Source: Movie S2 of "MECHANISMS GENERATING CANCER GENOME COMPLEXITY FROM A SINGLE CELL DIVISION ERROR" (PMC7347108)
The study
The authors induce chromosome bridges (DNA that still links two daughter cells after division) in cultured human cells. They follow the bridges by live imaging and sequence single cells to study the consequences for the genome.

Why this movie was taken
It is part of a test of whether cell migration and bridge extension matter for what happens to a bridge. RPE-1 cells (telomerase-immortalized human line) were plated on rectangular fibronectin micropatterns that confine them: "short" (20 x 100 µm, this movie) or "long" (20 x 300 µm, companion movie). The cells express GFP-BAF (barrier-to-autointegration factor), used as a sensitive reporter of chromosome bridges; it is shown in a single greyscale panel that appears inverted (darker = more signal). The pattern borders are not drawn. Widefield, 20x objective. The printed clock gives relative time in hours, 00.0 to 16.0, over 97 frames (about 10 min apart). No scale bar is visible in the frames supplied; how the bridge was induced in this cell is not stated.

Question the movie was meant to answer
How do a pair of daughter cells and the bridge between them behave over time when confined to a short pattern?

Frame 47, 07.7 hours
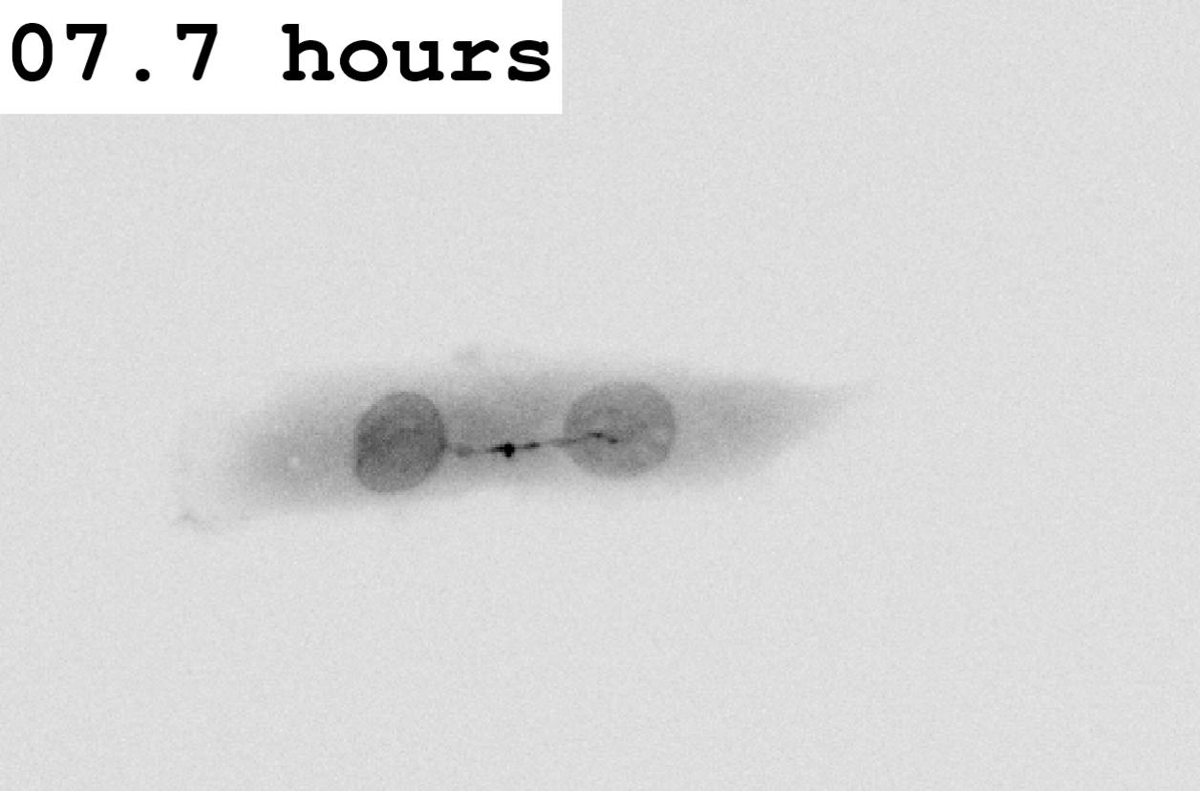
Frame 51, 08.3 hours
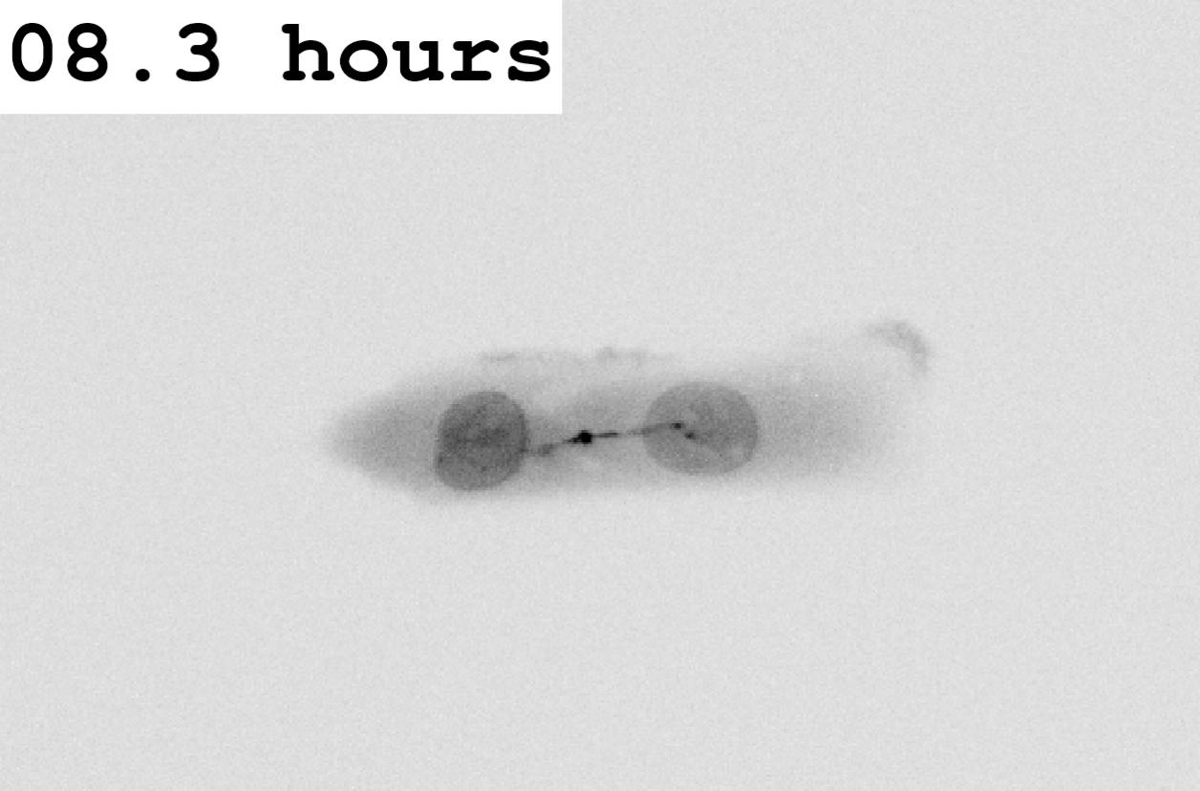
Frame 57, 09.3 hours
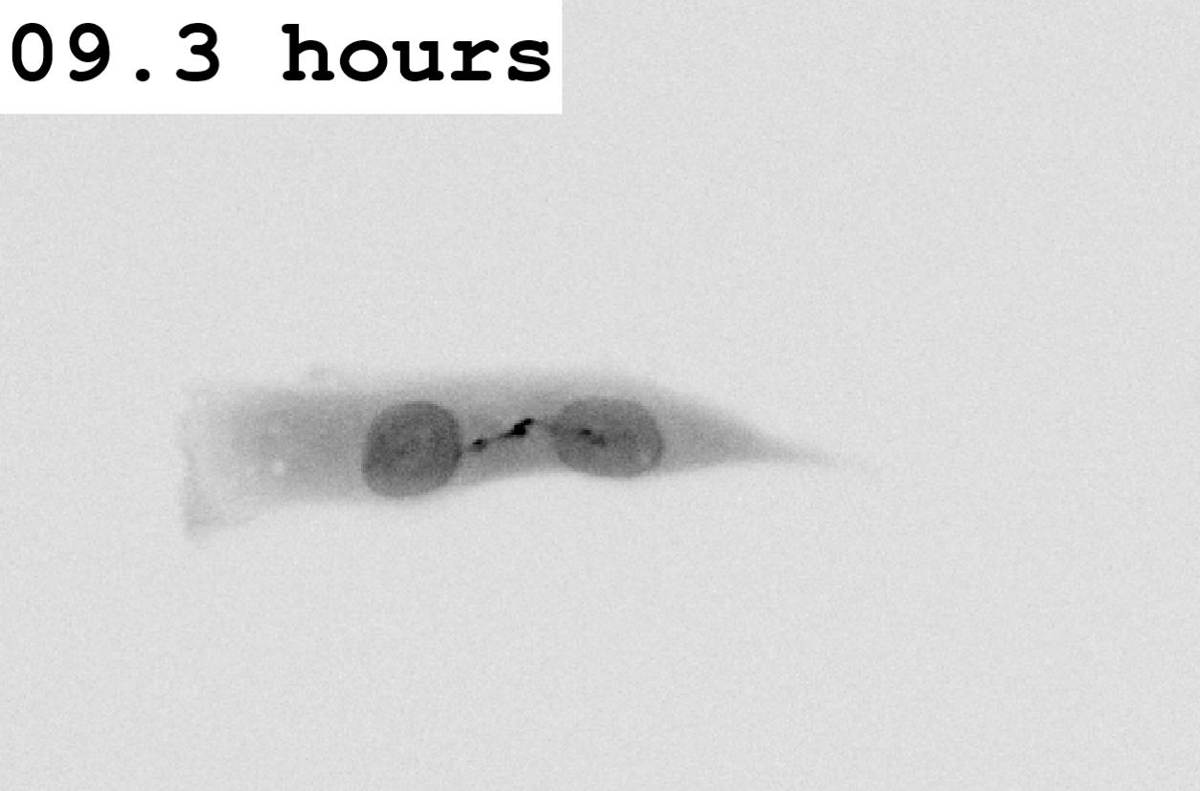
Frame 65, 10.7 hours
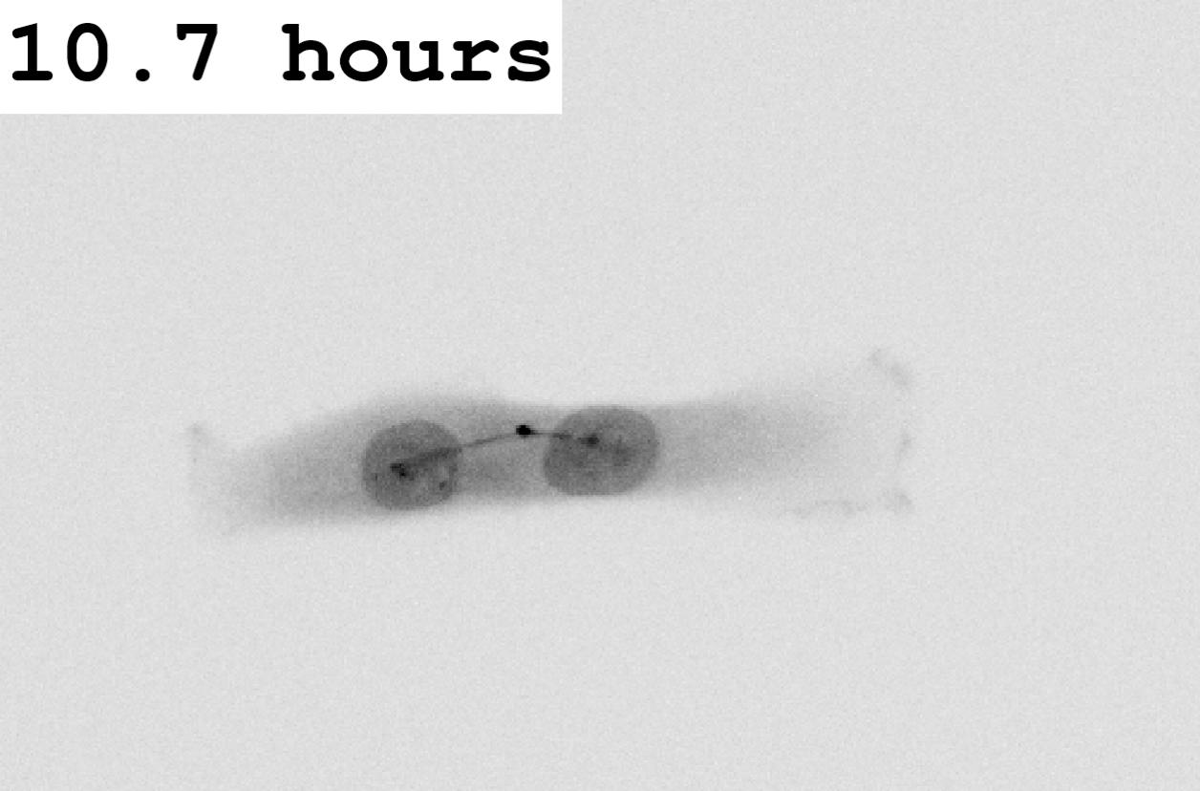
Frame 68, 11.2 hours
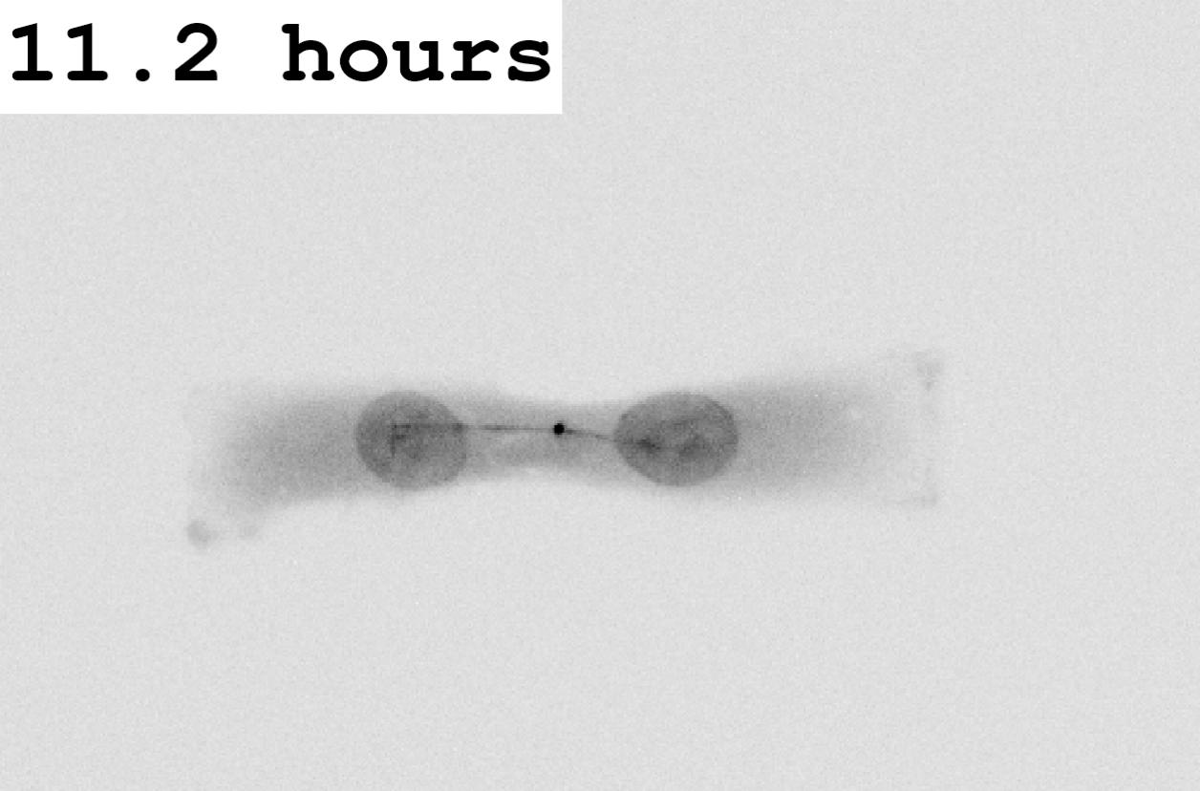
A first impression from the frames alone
A faint swelling comes before both BAF flares, on the same side of the bridge. Seen: a faint swelling lies beside the sister's nucleus from about 6.8 hours (also 7.2, 7.7, 8.2 and 8.3), before the brief flare noted at 8.5. A similar one is visible at 13.2 and 13.7 hours, before the bulb of 13.8. None as clear is seen on the first daughter's side. Inference: the swelling is a widened, envelope-wrapped pocket of bridge chromatin with a weak lamina, which lights up when it ruptures. The swelling would then predict the site of rupture, and repair may leave a site that fails again. The events are only two, and whether the same DNA segment is involved is unknown.

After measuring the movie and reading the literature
Bridge bulge lights up again nearby
On one DNA bridge between two human daughter cells, a faint widened spot near the same nucleus was visible before both of two sudden pile-ups of a DNA-binding protein, which may mean that a weak pocket of envelope burst and was patched, though no rupture marker was imaged.

First, what is missing. The movie has one channel, GFP-BAF. No reporter of rupture, lamina, membrane or DNA was imaged, only one bridge shows the effect, and no tool calls remained for more tests. The cause is therefore untested.

What is seen is sound. Beside one daughter's nucleus the bridge is widened in 11 of 11 frames before the first flare (10-13 px, against 4-9 px at the mirror position). In frame 52 the signal there rises 3.8-fold, then shrinks to a bead. A similar widening in frames 80, 82 and 83 becomes the bulb of frame 84. So 2 of 2 large flares had a swelling at their place. A small flare in frame 81 was missed by the first reader. The nuclei swap sides in between, but both flares lie on the side of the same daughter.

A bead can be followed between the flares. From frame 64 to 83 its distance from the central dot varied much less than that of the nuclear edge (78 +/- 9 against 69 +/- 31 px, by eye), so it seems to ride on the bridge. The link has gaps, where nuclei overlap it, and its distance still changes with stretch (r = 0.54 with the edge; only 38-58 px early on).

Several results speak against a wide claim. One of four dark events on that side (frame 83, +55 px) had no visible swelling. BAF fell in the daughter's nucleus after the second flare (114 to 94) but not cleanly at the first. The swelling is wider than the bridge, not brighter. The mirror control is unusable for event 2. In S1, BAF spots appear with no resolvable swelling; the other four movies cannot test it.

My best reading, at about 50%, is a pocket of bridge envelope that opens, is patched and opens again. Compaction of slack bridge DNA, or a micronucleus on the bridge, remain possible. The swelling was quiet for about 1.7 hours before the first flare, so it may mark where but not when; 'predicts' is too strong for two flares.

The source already says that BAF accumulations are often seen on bridges and resemble rupture; its Fig. 1B prints this cell with bead and bulb unmarked, and Fig. S4 measures rupture per cell only. The nearest other paper opened, PMC13761373, shows blebs of whole nuclei forming first and rupturing repeatedly in place. What is left as new is a single example of that order on a chromosome bridge.

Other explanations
1. Slack or looped bridge chromatin that compacts and relaxes, without rupture (about 25%). For: the bridge darkens when the nuclei approach (frames 58-62, 72-75); the paper describes slack, BAF-bright stretches; event 1 came as the nuclei closed in (nuclear edge about 80 px from the dot in frame 42, about 50 in frame 52). Against: the bulb of frame 84 appears at near-full stretch.
2. A micronucleus or bud on or beside the bridge (about 15%). For: compact round bead, ring-like in frames 60-61, oval bulb. Against: it lies in line with the bridge whenever the bridge is straight. Not separable without a DNA or membrane marker.
3. Bridge base, the tapered junction with the nucleus (about 7%). For: the feature sits at the nuclear edge in frames 69-79 and its distance correlates with that edge (r = 0.54). Against: about 25-35 px of thinner bridge separate it from the nucleus in 80-83.
4. Overlapping cytoplasm, noise or focus (about 3%). Against: seen in 11 successive frames with local background removed; the dot keeps a similar width (10-15 px).

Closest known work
PMC7347108 (source, opened): BAF accumulations along bridges, suggested as rupture of a fragile bridge envelope. Same: the flare and its reading. Differs: no preceding swelling or repeat at one place.
PMC13761373 (opened in passages): in nuclei of mouse fibroblasts and HT1080, blebs form before rupture in over 80% of resolvable cases, rupture repeatedly in the same bleb, and are called a 'persistent site of nuclear rupture'. Same: bulge first, repeat at one place. Differs: main nucleus, NLS reporter, most ruptures within 25 min of bleb formation against at least 1.7 h here. No matching passage on bridges or micronuclei was returned.
What is left as new: one example of that order on a chromosome bridge, by BAF alone.
Abstracts only: PMC9617480, PMC8909658 (BAF at nuclear ruptures); PMC13258145 (BAF and cGAS-STING on bridges, should be read); PMC11446916 (emerin and bridge resolution). Seven searches found no report of a swelling on a bridge before BAF flares.

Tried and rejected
Automatic segmentation mostly merged the two nuclei and a second attempt returned nothing, so nuclear values come from hand-placed 45-px patches and bead and edge positions were read by eye. Rejected: wrong daughter after the swap; noise or cytoplasm; simple nuclear edge (less firmly, see r = 0.54). Withdrawn from my first draft: that the feature keeps a fixed distance from the dot, and that BAF loss from nucleus B supports both flares. Dark material on B's side in frames 13-31 could not be joined to the later swelling through the overlap of frames 33-37.

